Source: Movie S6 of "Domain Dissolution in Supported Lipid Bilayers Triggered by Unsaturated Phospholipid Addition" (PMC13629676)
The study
The authors add liposomes of defined composition to supported lipid bilayer (SLB) patches on glass, made by bursting giant vesicles, and test what this does to coexisting liquid-ordered (Lo) and liquid-disordered (Ld) phases. It is a cell-free model membrane.

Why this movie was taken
It concerns a protein bound to a lipid that prefers the Lo phase. The patch is 2:2:1 DOPC/DPPC/cholesterol with 1 mol % ganglioside GM1, incubated with 10 nM cholera toxin B-subunit (CTxB)-Alexa 488, then washed. DOPC liposomes (100 µL, 0.1 mg/mL) are then added to the chamber. Left panel (TRITC, red): TR-DHPE, a lipid dye marking the Ld phase. Middle (FITC, green): CTxB-Alexa 488 bound to GM1, marking the Lo phase. Right: overlay. Fluorescence microscopy, 100× objective. The printed clock runs from 0 to 20 min. Scale bar 5 µm.

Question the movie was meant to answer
After DOPC liposomes are added, do the distributions of the lipid dye and of GM1-bound CTxB change, and if so how and when?

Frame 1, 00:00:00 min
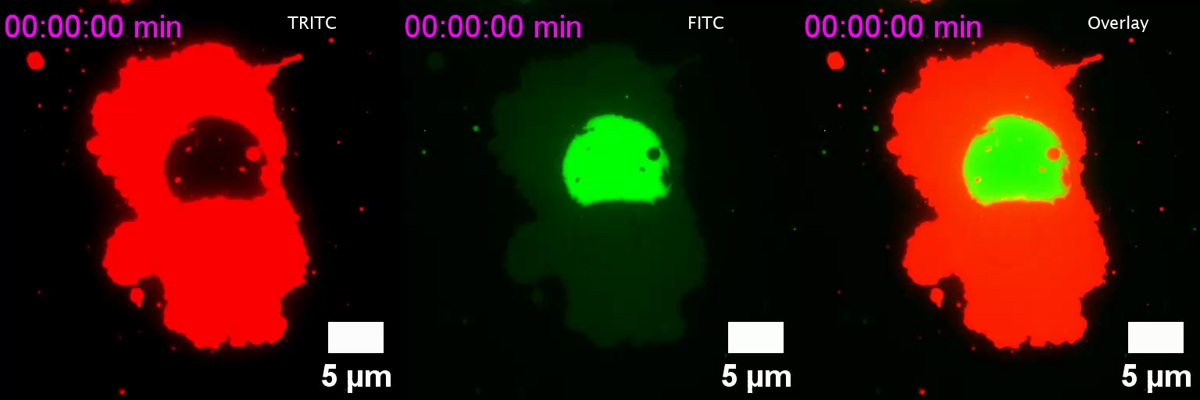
This is a cell-free membrane: a single lipid bilayer patch on glass, left by a burst giant vesicle. At this composition the saturated lipid DPPC packs with cholesterol into an ordered (Lo) phase, while unsaturated DOPC dominates a looser, disordered (Ld) phase. Both are fluid, so molecules can diffuse and partition between them, and line tension at the phase boundary penalises a long interface. TR-DHPE prefers Ld. CTxB, a pentamer that can bind up to five GM1 headgroups, reports GM1 in Lo, as clustered receptors do in raft models of cell membranes.

The patch is clearly phase-separated now. One Lo domain about 9 µm across holds most of the CTxB and nearly excludes TR-DHPE, and the surrounding Ld membrane shows the reverse, with only faint CTxB. The boundary is sharp, and small Ld islands inside the domain carry dye but lack CTxB. The domain's flattened, uneven lower edge suggests that friction or pinning on the glass resists rounding.

The added DOPC liposomes carry no cholesterol, so they could draw cholesterol out of the patch, donate DOPC, or both. The test is whether Lo survives, and whether CTxB-GM1 follows it. The display looks saturated for TR-DHPE in Ld and for CTxB in Lo, so modest dilution of either marker in its own phase could go unseen.

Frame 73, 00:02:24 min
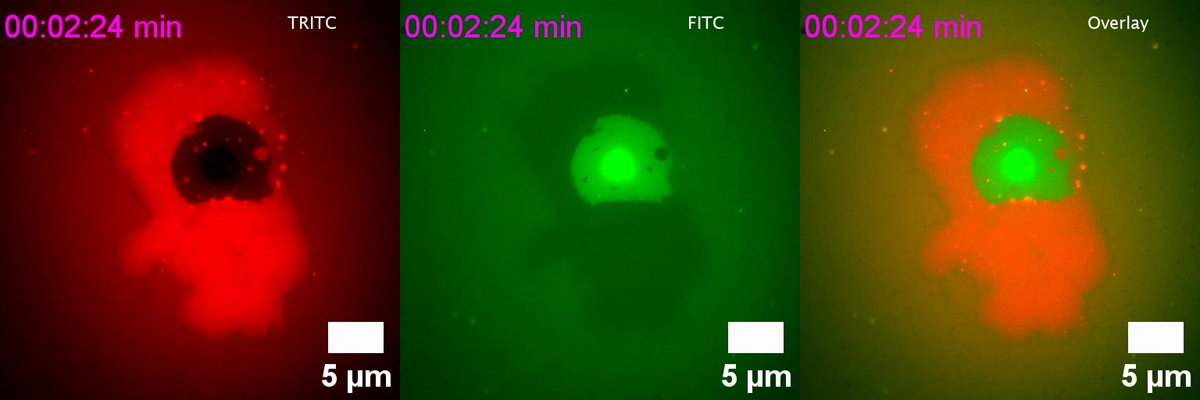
The patch has been fused into a growing DOPC bilayer, and its Lo domain is dissolving from the rim inward. Little changes until after 00:24. By 00:40 ragged new membrane grows from the patch edge, presumably as liposomes rupture there, and by about 01:40 it fills the field. Both TR-DHPE and CTxB spread into it, so it is continuous with the patch and dilutes its lipids. CTxB signal also roughly doubles in the old Ld membrane, as expected if CTxB-GM1 released from Lo passes through it, although weaker energy transfer to the thinning TR-DHPE could add to this.

CTxB then leaves the domain behind an inward-moving front: between 01:12 and 02:24 its bright core shrinks from roughly 9 to 3 µm and becomes round. Line tension in a fluid phase would do this, but so could lipid loss by diffusion from all sides. Yet the old outline persists as a fixed annulus with intermediate CTxB and slightly more TR-DHPE than the core. The patch footprint also stays rich in TR-DHPE. Probably the upper leaflet, which carries CTxB, remixes first while the glass-facing leaflet lags; cholesterol loss leaving a DPPC-rich solid rim is an alternative. The footprint's lower CTxB signal could reflect energy transfer to TR-DHPE.

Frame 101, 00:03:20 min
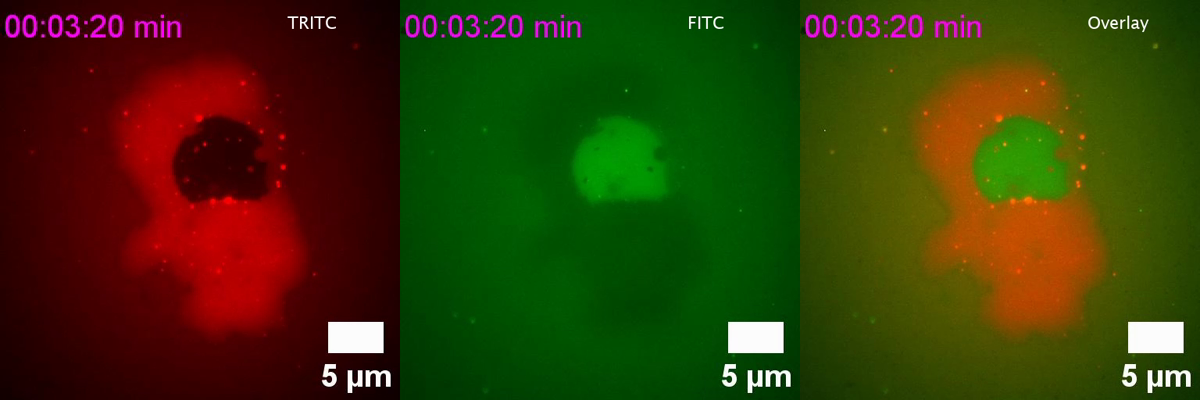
The fully ordered core of the domain has now dissolved, leaving a single residual phase across the old footprint. The CTxB-rich core keeps shrinking from about 3 µm, is only a trace by 02:52 and is gone by 03:04. The darker TR-DHPE spot vanishes with it, so CTxB-GM1 and dye exclusion change together, as expected if Lo order itself is lost and its lipids disperse into the surrounding bilayer.

Dissolution is still incomplete. The old footprint excludes much TR-DHPE and shows more CTxB signal than its surroundings. This two-step loss fits one leaflet, probably the upper one, having remixed while the glass-facing leaflet stays ordered, though a DPPC-rich solid remains possible. The excess CTxB signal could be GM1 held over that order, or less energy transfer there. The outline is not entirely fixed: an island at its edge has opened into a notch, so slow erosion continues. TR-DHPE dims across the patch, through escape, bleaching or both.

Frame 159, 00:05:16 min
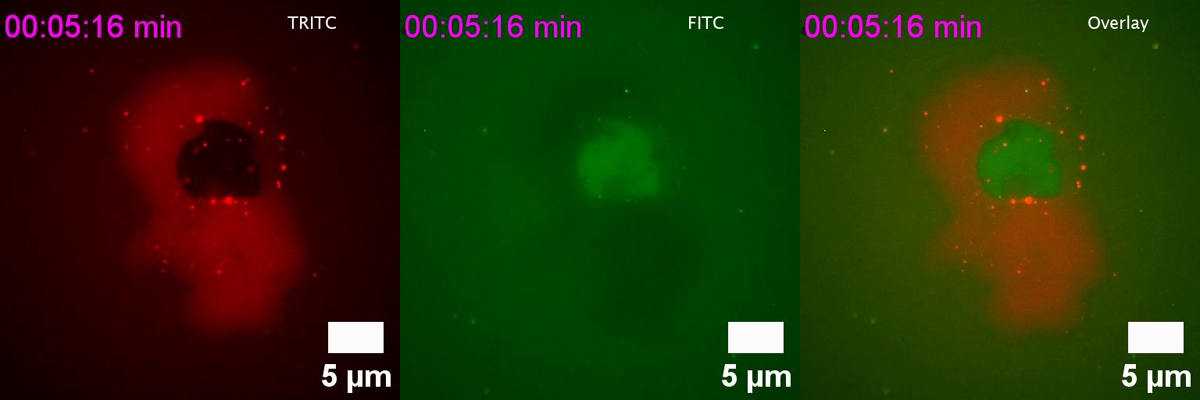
The residual ordered domain is now eroding slowly from its edge, far more gradually than the core did. It narrows from roughly 8.5 to 7.5 µm in about 2 min, losing most from the side with the notch, which has become shallower. Small dye-bearing islands and spots stay in place while the boundary retreats, so lipids are probably leaving at the edge, without the domain moving or contracting as a whole. The flat lower edge barely advances, but a diffuse zone just inside it, faint at 03:20 and clear by about 04:00, holds more TR-DHPE than the domain on either side and about a tenth less CTxB. The two markers change there together, so both still report the same local loss of order.

The surrounding TR-DHPE footprint dims and its margin softens, which fits slow mixing in a glass-coupled leaflet, although bleaching probably contributes because CTxB dims across the field too. The CTxB shadow over the footprint weakens as TR-DHPE falls, consistent with energy transfer. A slowly dissolving DPPC-rich solid is not excluded.

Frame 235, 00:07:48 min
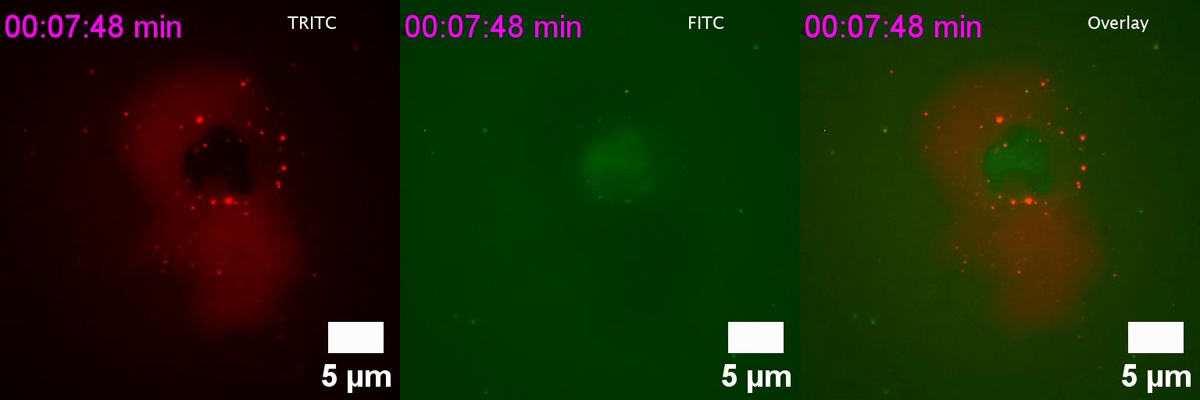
The residual ordered domain keeps dissolving in place, and CTxB-GM1 enrichment fades with it. The domain narrows from about 7.5 to 6.3 µm in 2.5 min, a pace similar to before. The diffuse zone inside its flat lower edge deepens into a TR-DHPE-filled bay between two lobes. CTxB is lost there too, so both markers still report melting of the same order.

Line tension should fill such a bay in a freely flowing Lo domain. Its growth instead suggests a boundary held by the glass, in a slow lower leaflet or a DPPC-rich solid; these frames do not separate the two.

CTxB signal in the domain still exceeds even the dye-poor bilayer outside the footprint, by nearly half. Energy transfer alone therefore probably cannot explain the excess, and some GM1 seems to be retained over the order. The TR-DHPE footprint dims and blurs further, and its CTxB shadow nearly disappears, consistent with dye escape and weaker energy transfer, although bleaching probably contributes to the fading of both markers.

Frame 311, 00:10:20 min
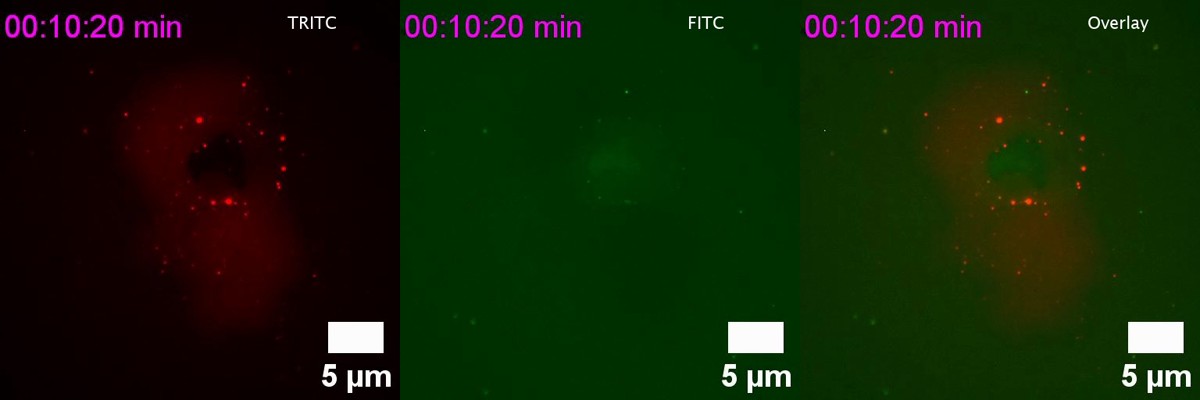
The residual ordered domain continues to dissolve in place at a fairly steady pace, narrowing from about 6.2 to 5.2 µm in 2.5 min, with no second abrupt collapse like that of the core. The lobe beside the bay on the notch-free side also retreats, while dye-bearing spots hold position as the boundary passes, so lipid is still being lost at the edge.

CTxB-GM1 enrichment over the remaining domain also weakens: its signal exceeds the dye-poor bilayer outside the footprint by about a third, down from nearly half at 07:48. Uniform bleaching would dim both together and largely preserve their ratio, so GM1 retention over the order is probably weakening, although trapped, bleached CTxB could contribute. A fainter CTxB halo fills the vacated parts of the domain and stops near the original Lo outline. The vacated strip on the notch side holds more TR-DHPE than the bilayer outside, so weaker energy transfer should not be its cause; some CTxB has probably been left behind there.

The TR-DHPE footprint fades further but keeps its shape, consistent with slow escape plus bleaching. A slow lower leaflet and a DPPC-rich solid both remain possible.

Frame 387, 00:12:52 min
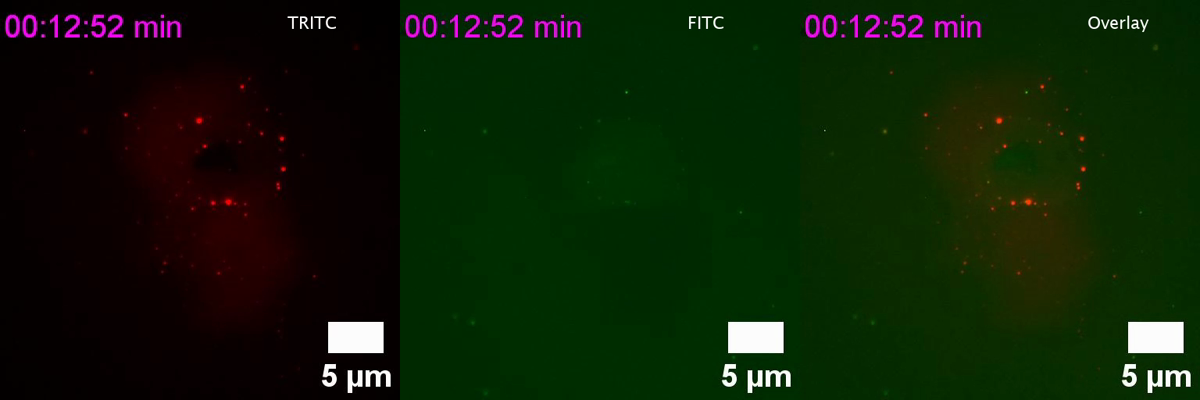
The residual ordered domain is approaching complete dissolution, still in place and without an abrupt step. It narrows from about 5.2 to roughly 4 µm. Its area falls proportionally faster, because the lobe beside the bay on the notch side melts away. The bay disappears as its flank dissolves, leaving a compact remnant. Its simpler outline therefore need not mean that line tension has begun rounding it, and dye-bearing spots stay fixed as the edge retreats past them.

CTxB-GM1 is now barely enriched over the remnant compared with the vacated membrane around it, although TR-DHPE is still excluded there, so dye exclusion outlasts clear CTxB preference. The CTxB that remains forms a faint disc over the original Lo domain, well beyond the remnant. Present order cannot explain that disc. Weaker energy transfer is unlikely too, because the vacated membrane holds more TR-DHPE than the dimmer bilayer outside the footprint. Slow or immobile CTxB left where Lo used to be is more plausible. The signals are faint, so bleaching limits this comparison. A lagging lower leaflet and a DPPC-rich solid remain indistinguishable.

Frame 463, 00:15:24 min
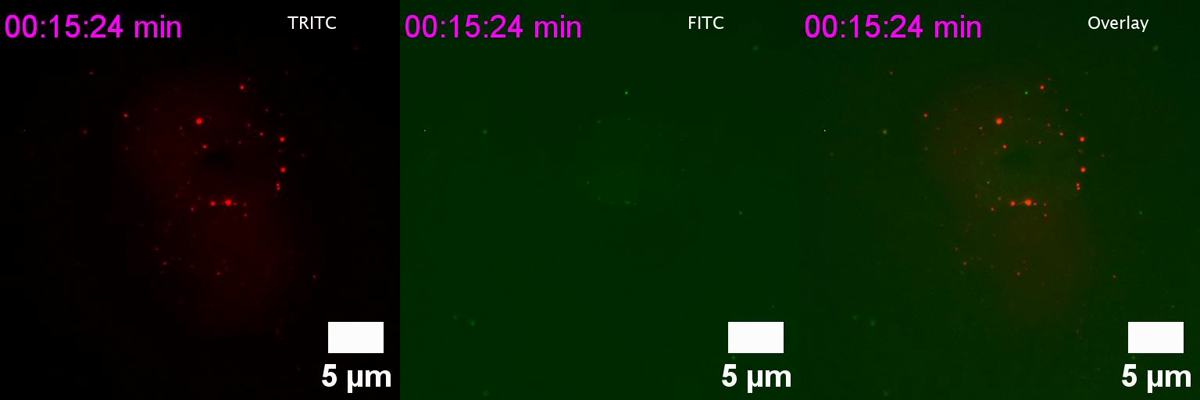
The residual ordered domain is now nearly gone, still shrinking where it sits. Its TR-DHPE-poor area narrows from about 4 to roughly 3 µm and becomes shallower, losing most from the side facing the old flat edge. The retreat stays gradual, so the slow second stage is ending without a collapse. Part of its fading contrast comes from the surrounding dye dimming, so the true edge may lie slightly beyond what can be seen.

CTxB-GM1 no longer clearly picks out the remnant. The broad, faint disc over the former Lo domain remains, still several per cent brighter than the bilayer around it, so any lingering preference for the order is now practically untestable against it.

TR-DHPE has not evened out: the membrane vacated by the domain still holds less dye than the adjacent old Ld footprint, but more than the bilayer beyond the patch. A freely mixing fluid bilayer should level micrometre-scale differences within minutes, so this supports a slow, glass-coupled leaflet, though it cannot show whether the remnant itself is Lo or DPPC-rich solid.

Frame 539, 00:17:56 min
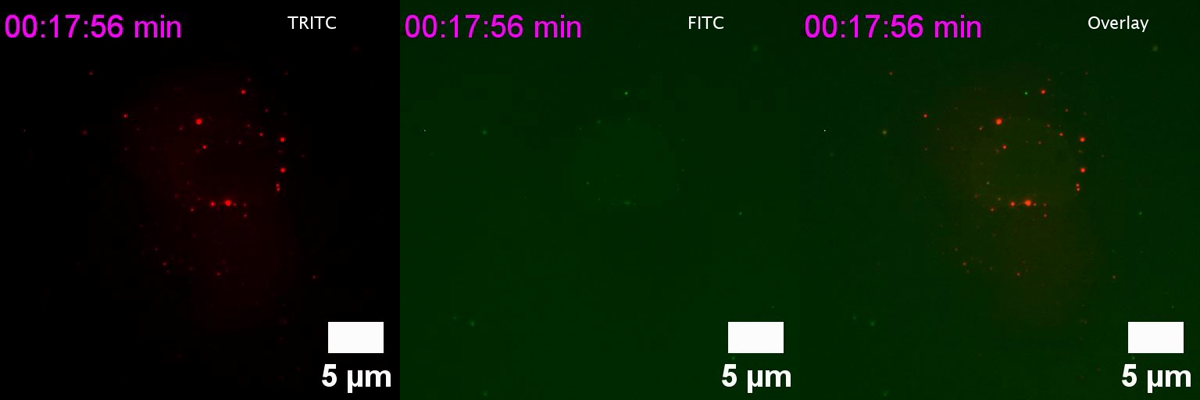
The last of the residual ordered domain dissolves into the surrounding membrane. Its TR-DHPE-poor hole shrinks from roughly 3 µm to a faint trace by about 16:40 and cannot be distinguished from about 17:04 on. Dye rises slightly in the remnant while it falls around it, so the hole truly fills and does not only lose contrast. No visible phase boundary remains, although a very small remnant could hide in the dim signal. The slow stage thus lasts about 14 min after the core vanished, against roughly 2 min for the core itself.

TR-DHPE in the former domain is now almost level with the adjacent old Ld membrane, mainly because that membrane keeps dimming while the former domain hardly changes. Both stay above the bilayer beyond the patch, so exchange near the glass remains slow.

The faint CTxB disc persists and reproduces the original Lo outline closely, including the gap once occupied by the Ld island at the notch. A fluid Lo domain would not restore a boundary that dissolved many minutes earlier, so the disc is probably a fixed imprint of CTxB left in place, not surviving Lo.

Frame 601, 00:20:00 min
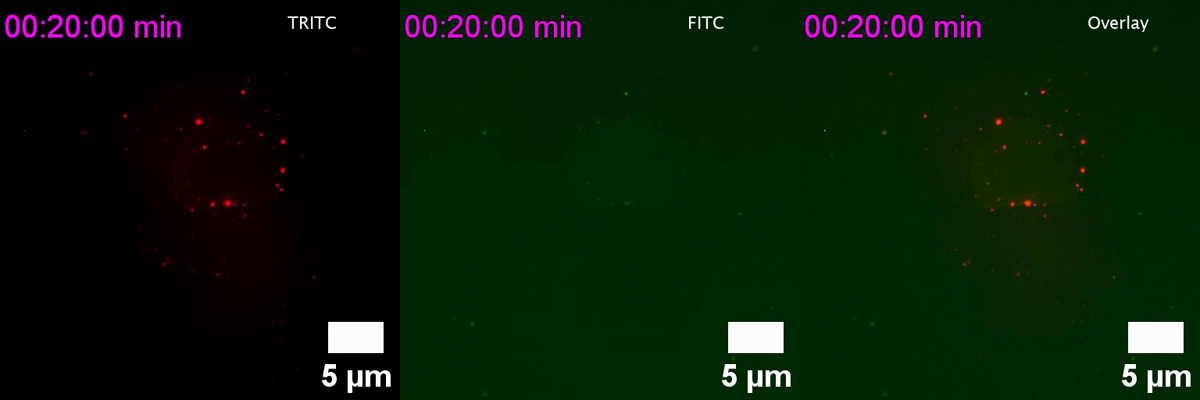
The membrane shows no new phase change in its last 2 min: no ordered domain reappears, as expected if DOPC addition and lipid exchange have moved the patch out of its two-phase region. TR-DHPE keeps dimming in the old Ld footprint but hardly in the former domain, which now holds slightly more dye than the adjacent Ld membrane. Most dye-bearing spots stay in place, so mixing near the glass is still incomplete.

The faint CTxB disc persists with little loss. It matches the original 9 µm Lo domain in size and outline, including the old island gap, where TR-DHPE is low too. Both markers are therefore slightly retained inside the imprint, so low dye and weak energy transfer cannot explain the CTxB. Slow or immobile material, perhaps held by multivalent GM1 binding or contact with the glass, fits best. The signals are only just above their surroundings, and nanoscale order below optical resolution cannot be excluded.

Overall, both markers redistributed when Lo dissolved: abruptly by about 3 min, then slowly until about 17 min. Bulk CTxB-GM1 enrichment thus depended on Lo order, and CTxB binding did not preserve the domain.

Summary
This supported bilayer separates DPPC- and cholesterol-rich Lo from DOPC-rich Ld. At 00:00, CTxB-GM1 fills an Lo domain about 9 µm across that nearly excludes TR-DHPE. From about 00:40, new membrane spreads from the patch edge, presumably as DOPC liposomes rupture there, and fills the field by about 01:40. Both markers enter it, so it is continuous with the patch and dilutes its lipids.

The domain then dissolves in two stages. A CTxB-bright core shrinks from about 01:12, becomes round and vanishes by 03:04. A residual domain, still dye-poor and moderately CTxB-rich (03:20), erodes in place, narrowing to about 5 µm at 10:20 and roughly 3 µm at 15:24, and is undetectable from about 17:04. No ordered domain reappears by 20:00. The added DOPC, possibly with cholesterol loss to cholesterol-free liposomes, probably moved the membrane out of its two-phase region. Bleaching probably contributes to the fading of both markers.

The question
Yes, both distributions change. CTxB-GM1 and TR-DHPE are sharply complementary at 00:00. Between about 1 and 3 min both spread into the new bilayer, and the CTxB-rich core disappears. Over the dye-poor residual domain, CTxB still exceeds the bilayer outside the footprint by about three quarters at 03:20 and about a third at 10:20. It no longer clearly marks the remnant by 15:24, while dye exclusion lasts until about 17 min. CTxB-GM1 enrichment therefore depended largely on Lo order, and bound CTxB did not preserve it.

The movie answers whether and when clearly, but how only partly: display saturation, bleaching and possible energy transfer limit quantification, and cholesterol is unlabelled. Imaging alone is an unlikely cause, since in a companion movie of a growing patch Lo and Ld coexist for the full 20 min.

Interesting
First, the core dissolved in about 2 min, but the residual domain took about 14 min more and kept an irregular outline. The upper leaflet may remix first while the glass-facing leaflet lags; in one DOPC bilayer on silica, lipids diffused about eight times more slowly in the lower leaflet [PMC12087848]. A DPPC-rich solid is the alternative. In a companion movie of DOPC addition, apparently without CTxB, the domains were gone by about 5 min, so patch differences matter or CTxB, which can stabilise ordered domains by cross-linking GM1 [PMC8402489], slowed the process. The two stages are certain, the cause only moderately likely. Leaflet-selective dye quenching, photobleaching recovery and matched patches without CTxB could separate these.

Second, a faint CTxB disc remains at 20:00, after dye exclusion has ended. It reproduces the original Lo outline, even the gap of an Ld island that had already dissolved, and holds slightly more TR-DHPE than adjacent membrane. It is probably a fixed imprint of slow or immobile material, perhaps held by multivalent GM1 binding or the glass; energy transfer does not explain it. Confidence in the imprint is moderate, in its cause low. Photobleaching recovery and a monovalent CTxB would test this.

Third, TR-DHPE-rich spots, several along the old flat domain edge and patch margin, mostly stay put. Some keep most of their signal while nearby membrane loses over 90%, so bleaching alone may not explain that loss, unless the spots are protected from it. Because the patch supplied the dye, they may be buds or tubules with restricted exchange, or pinned aggregates. Confidence is low. Bleaching single spots, applying flow and high-resolution imaging would help.

